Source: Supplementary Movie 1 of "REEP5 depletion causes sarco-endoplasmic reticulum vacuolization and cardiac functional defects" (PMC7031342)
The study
The authors ask what REEP5, a membrane protein of the sarco-endoplasmic reticulum, does in heart muscle cells. They use cultured mouse heart cells, mice and zebrafish embryos. In zebrafish they lower or remove REEP5 with a morpholino (which blocks translation) or with CRISPR/Cas9, and film the living heart.

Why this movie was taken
It is the control, side view, for comparison with the REEP5-depleted embryos. It shows one control zebrafish embryo at 96 h post fertilization; the exact line and any control injection are not stated for this movie. It is a single bright-field panel, with no fluorescent marker, filmed on a Zeiss AXIO Zoom V16 at ×63. The methods say embryos in the morpholino movies were treated with PTU to remove pigment. There are no labels, clock or scale bar in the frames seen; the frame interval is not given. The file has 418 frames, of which only about 129 are distinct, so many are repeats.

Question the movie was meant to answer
In a control embryo of this age, how do the atrium and ventricle beat relative to each other, how are they arranged, and how does blood move?

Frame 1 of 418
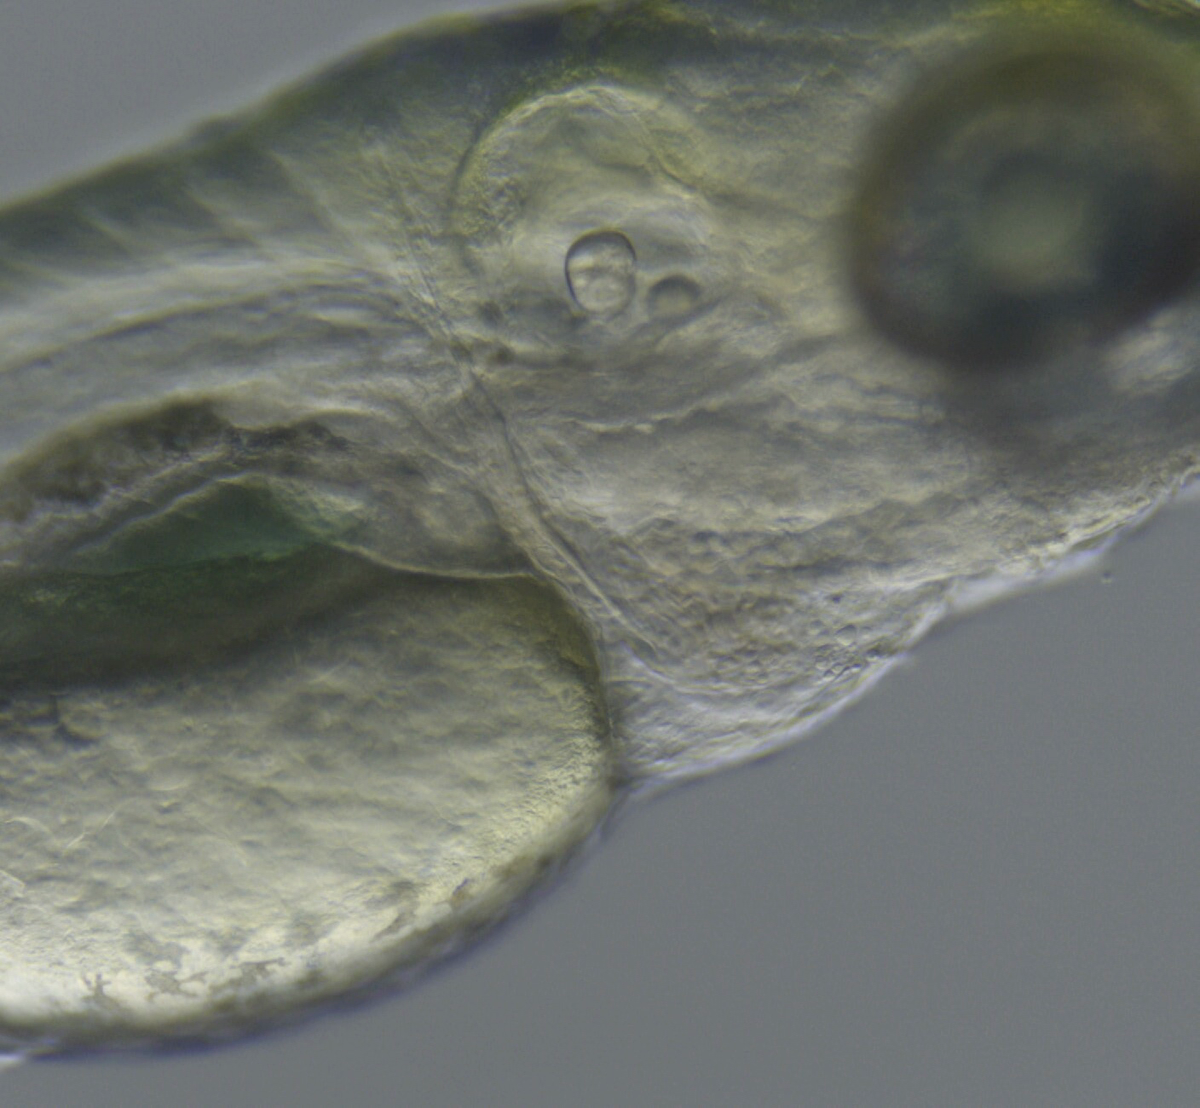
The heart of this four-day zebrafish lies in the pericardial cavity between the front of the yolk and the lower jaw, behind the eye and below the ear with its two otoliths. From other work, venous blood enters the thin-walled atrium at the sinus venosus, crosses the atrioventricular valve into the thicker, muscular ventricle, and leaves through the bulbus arteriosus toward the gill arches. Pacemaker cells at the venous pole start each beat, and slow conduction at the atrioventricular canal lets the atrium empty before the ventricle contracts. In each muscle cell, the sarcoplasmic reticulum releases calcium to drive shortening and takes it back up to allow relaxation. REEP5 sits in that membrane, so losing it could disturb contraction; this control shows the normal beat for comparison.

The embryo looks healthy here: the ventral body wall follows the heart region closely, with no swollen, fluid-filled pericardium of the kind that often accompanies heart failure in fish embryos. One chamber looks full: a smooth, thin border curves from the cleithrum, the slanting rod behind the heart, around granular, faintly tinted contents that are probably packed blood cells. The second chamber cannot be outlined. Small rounded bodies sit at the ventral wall in front of this border; they may be skin or pericardial cells, or blood cells, and one still frame cannot separate these.

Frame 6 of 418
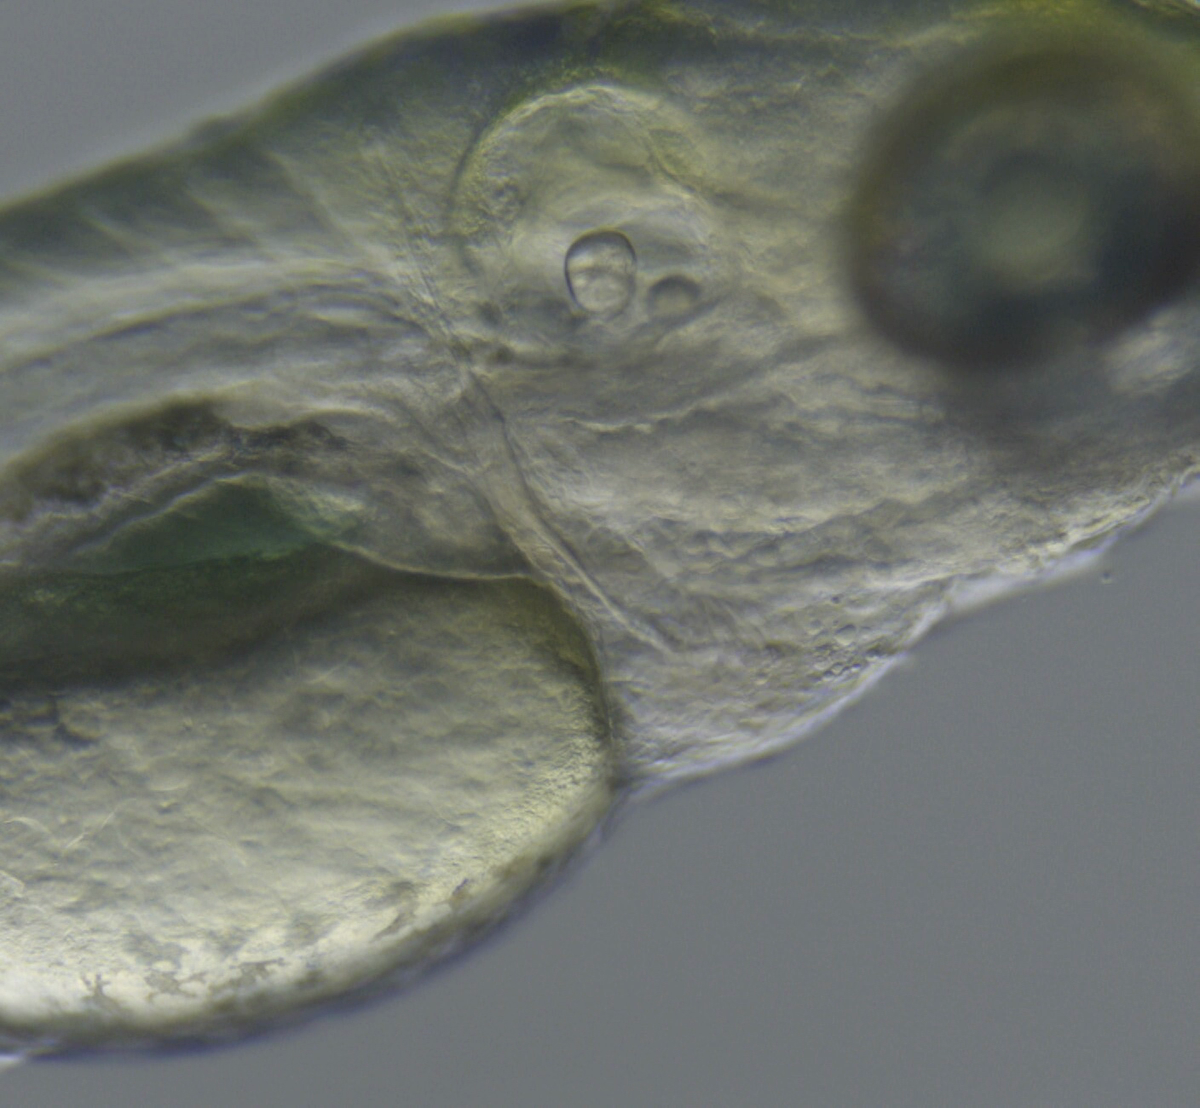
The full chamber has emptied, and blood now occupies the space ventral to it. The thin curved border has left its place and the granular contents have smoothed into a compact, greyer mass beside the lower cleithrum. In the space it vacated, a faintly tinted, granular area now reaches almost to the ventral body wall, while yolk, otoliths and body wall stay put, so the heart is moving, not the embryo.

The emptied chamber is probably the atrium: its wall looks thin, and it has drawn dorsally and backward toward the cleithrum and yolk, where venous blood enters. The tinted area nearer the ventral wall would then be the ventricle, filling with what the atrium expels. The opposite naming, a ventricle emptying while the atrium fills beneath it, cannot be excluded from one pair of images.

The rounded bodies at the ventral wall stayed in place through this change, so they are more likely cells of the body wall or pericardium than circulating blood cells.

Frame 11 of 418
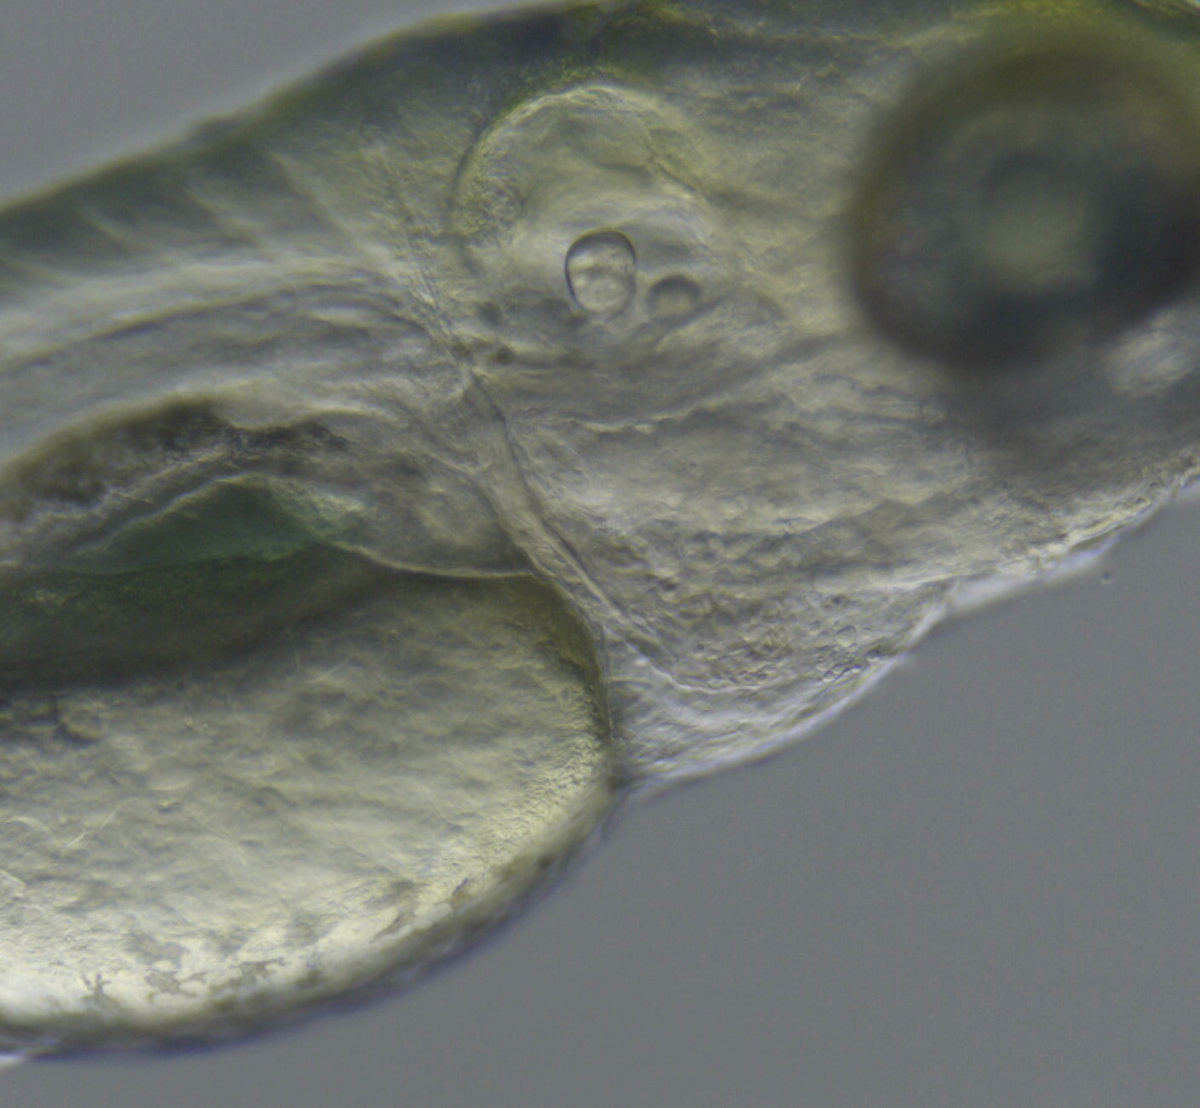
The chamber that is probably the atrium has refilled, and the blood ventral to it has withdrawn. The smooth border is back just inside the body wall, and coarse, tinted granules, consistent with packed red cells, fill the space above it up to the cleithrum. The tint that lay between border and body wall is gone and a clear, bright gap has replaced it, as expected if the ventricle beneath has ejected and pulled away while the atrium took in venous blood. The border returns close to its first position while yolk and otoliths stay still, so this is a reversible heartbeat.

The wedge in front of the cleithrum, clear when the chamber was empty, has become granular and tinted together with it, so it is probably the dorsal, venous-side part of the same chamber. The muscle lengthens again as the sarcoplasmic reticulum takes calcium back, though calcium itself is not seen. The two chambers therefore appear to change in opposite senses, but each image stands alone and the delay between them cannot be timed.

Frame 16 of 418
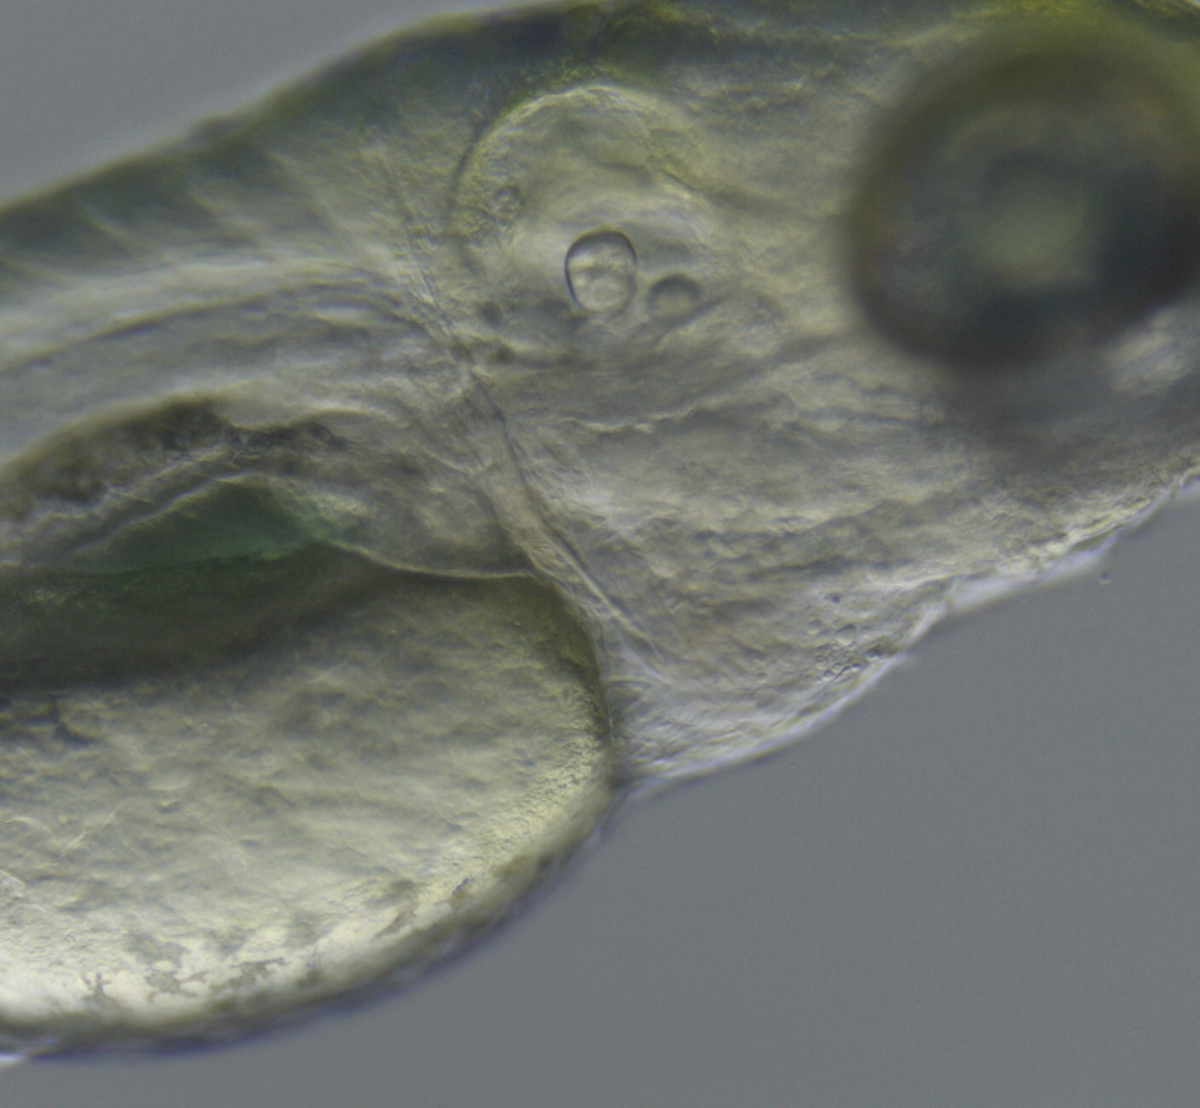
The probable atrium has started its next contraction. Its border has largely faded from its place inside the ventral body wall and its granules have smeared into streaks, as happens when a wall and the blood within it move while an image is being taken. The contents still carry their tint and lie over much the same area, and the clear gap beneath has not yet filled, so this is early in emptying rather than its end. Calcium released from the sarcoplasmic reticulum would be shortening the muscle cells now.

The rounded bodies at the ventral wall have again kept their positions and stayed sharp while the chamber blurred, which strengthens the view that they are cells of the body wall or pericardium. Yolk and otoliths are also still. The earlier empty image and this one catch different moments of the beat, so the cycle of filling and emptying is repeating. The ventricle has not visibly filled yet, and no cell can be followed between chambers.

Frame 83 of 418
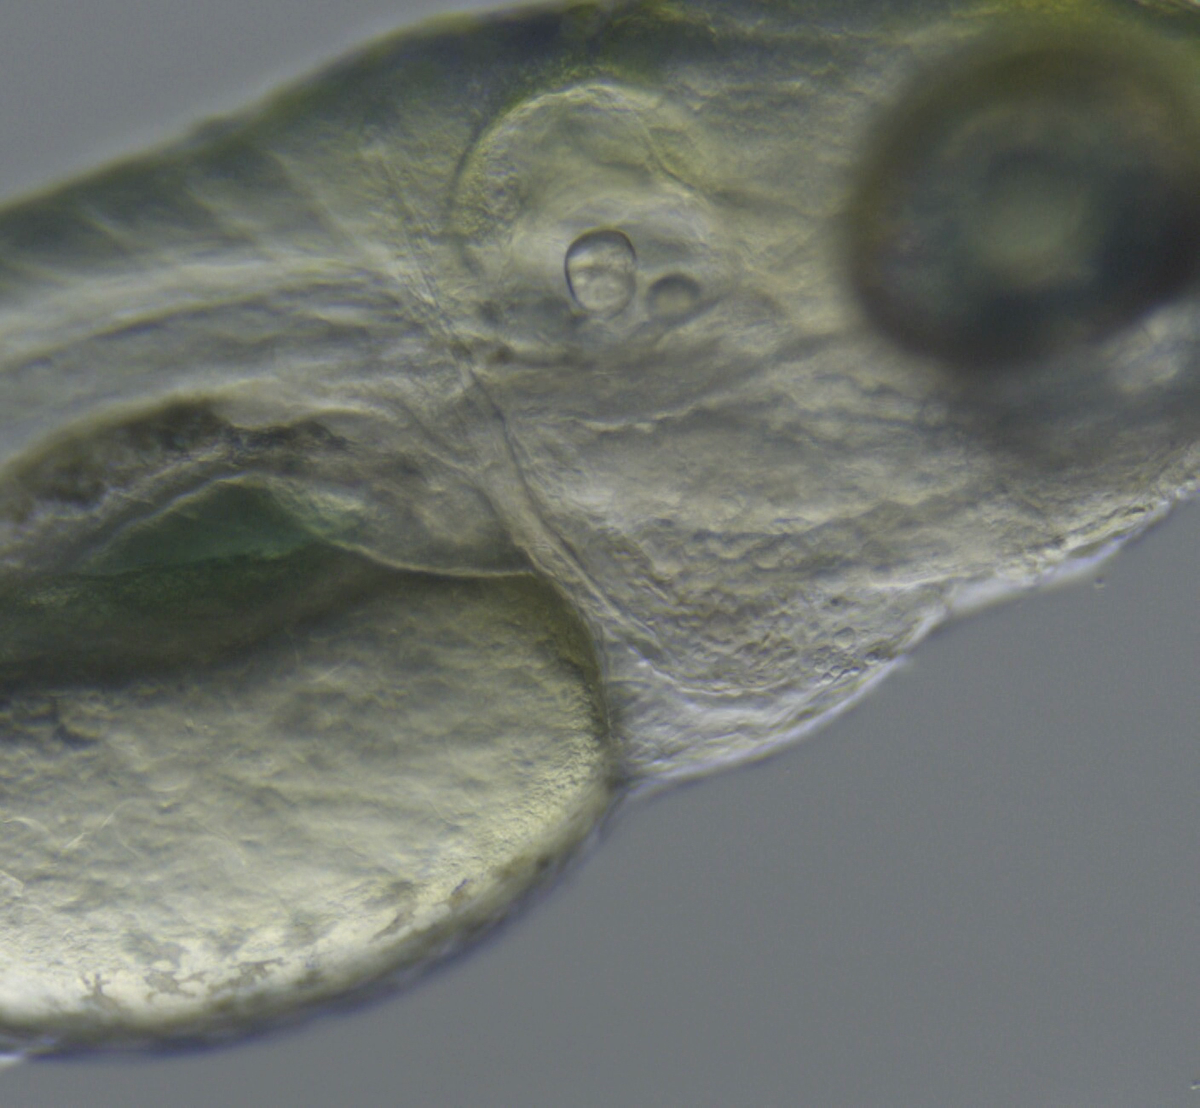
The heart keeps the same cycle over about five more beats: the probable atrium is full again, its curved border back inside the ventral body wall and coarse granules filling it up to the cleithrum. In the latest beat this chamber drew away from the body wall, and tinted, granular contents spread into the space ventral to it, almost to the wall. The border then reappeared with finer, sparser granules behind it while the ventral tint faded, and only later did the chamber become fully packed. This is the alternation expected if the atrium empties into a ventricle lying beneath it and refills while that ventricle ejects.

The pericardial space stays narrow, so there is no sign of fluid building up or of the filled chamber gradually enlarging. The border regains its place before the granules become dense, so the wall probably relaxes first and venous blood continues to pack the chamber afterwards. Some of the granular texture could instead be muscle wall coming back into focus. The valve and the path of single cells remain out of view.

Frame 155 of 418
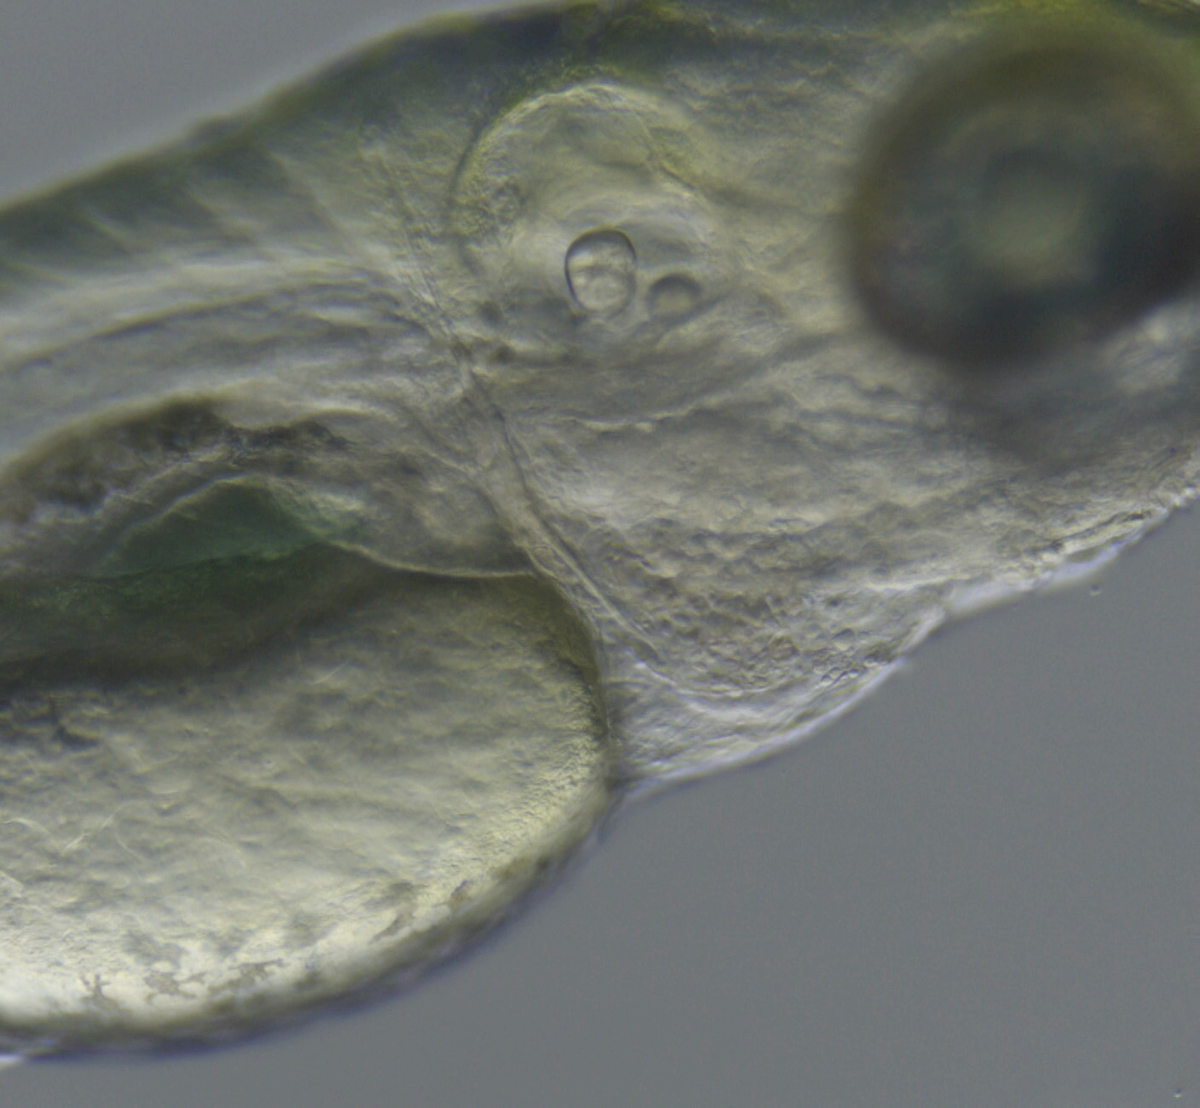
The heart has held a steady working state over about five more beats: the probable atrium again fills to the same curved border, with dense granules behind it and a narrow pericardial space. Nothing suggests that the chamber is dilating or failing to relax.

The latest beat shows clearly what contraction does. The chamber gathers into a compact, grey, finely striated wedge against the lower cleithrum, bounded by a short curved wall, so its muscle has drawn inward, dorsally and backward. It has lost most of its blood tint. The vacated space below and in front of it holds tinted granules that reach the ventral body wall, so a second blood-filled compartment, probably the ventricle, is expanded while the first is squeezed. Stationary surrounding tissue, including the rounded cells by the body wall, supports real heart movement.

As the first chamber relaxes, the ventral tint withdraws and the border regains nearly its full position while the contents are still patchy; dense packing follows with little further outward movement. Continued venous return could supply that last blood. No valve or directed flow can be seen, so chamber names rest on position and wall shape.

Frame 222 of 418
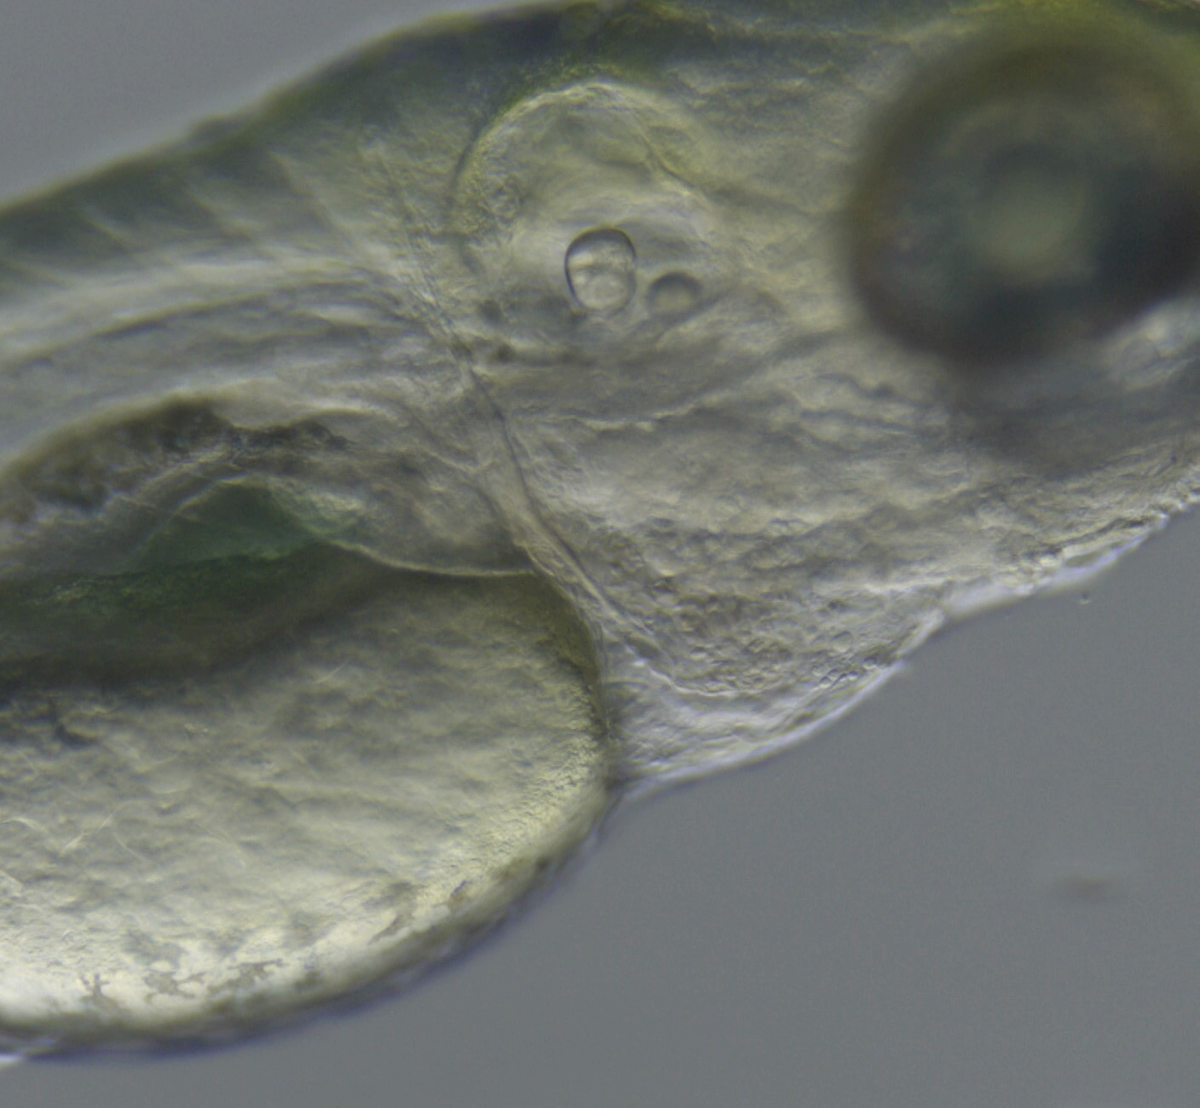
The heart is still beating with little change: about five beats later the probable atrium again fills to nearly the same curved border, with dense granules behind it and a narrow pericardial space. It is therefore restoring its filled size each beat, so filling and emptying remain balanced.

In the latest beat the chamber was first caught moving, its border gone and its contents smeared into a dark, tinted patch near the cleithrum, which is probably the atrium itself in mid-contraction. Next, a pale border was already moving back toward the body wall, with granules loosely scattered behind it and a fading tint still lying ventral to it, where the ventricle would be. Then the chamber was packed again and its border sharp. The tint leaves the dorsal chamber as it empties and appears ventrally, so the granules probably include haemoglobin-bearing red cells that pass between two compartments, although no single cell can be followed.

With only about three distinct images per beat, the delay between atrium and ventricle cannot be read from any single beat.

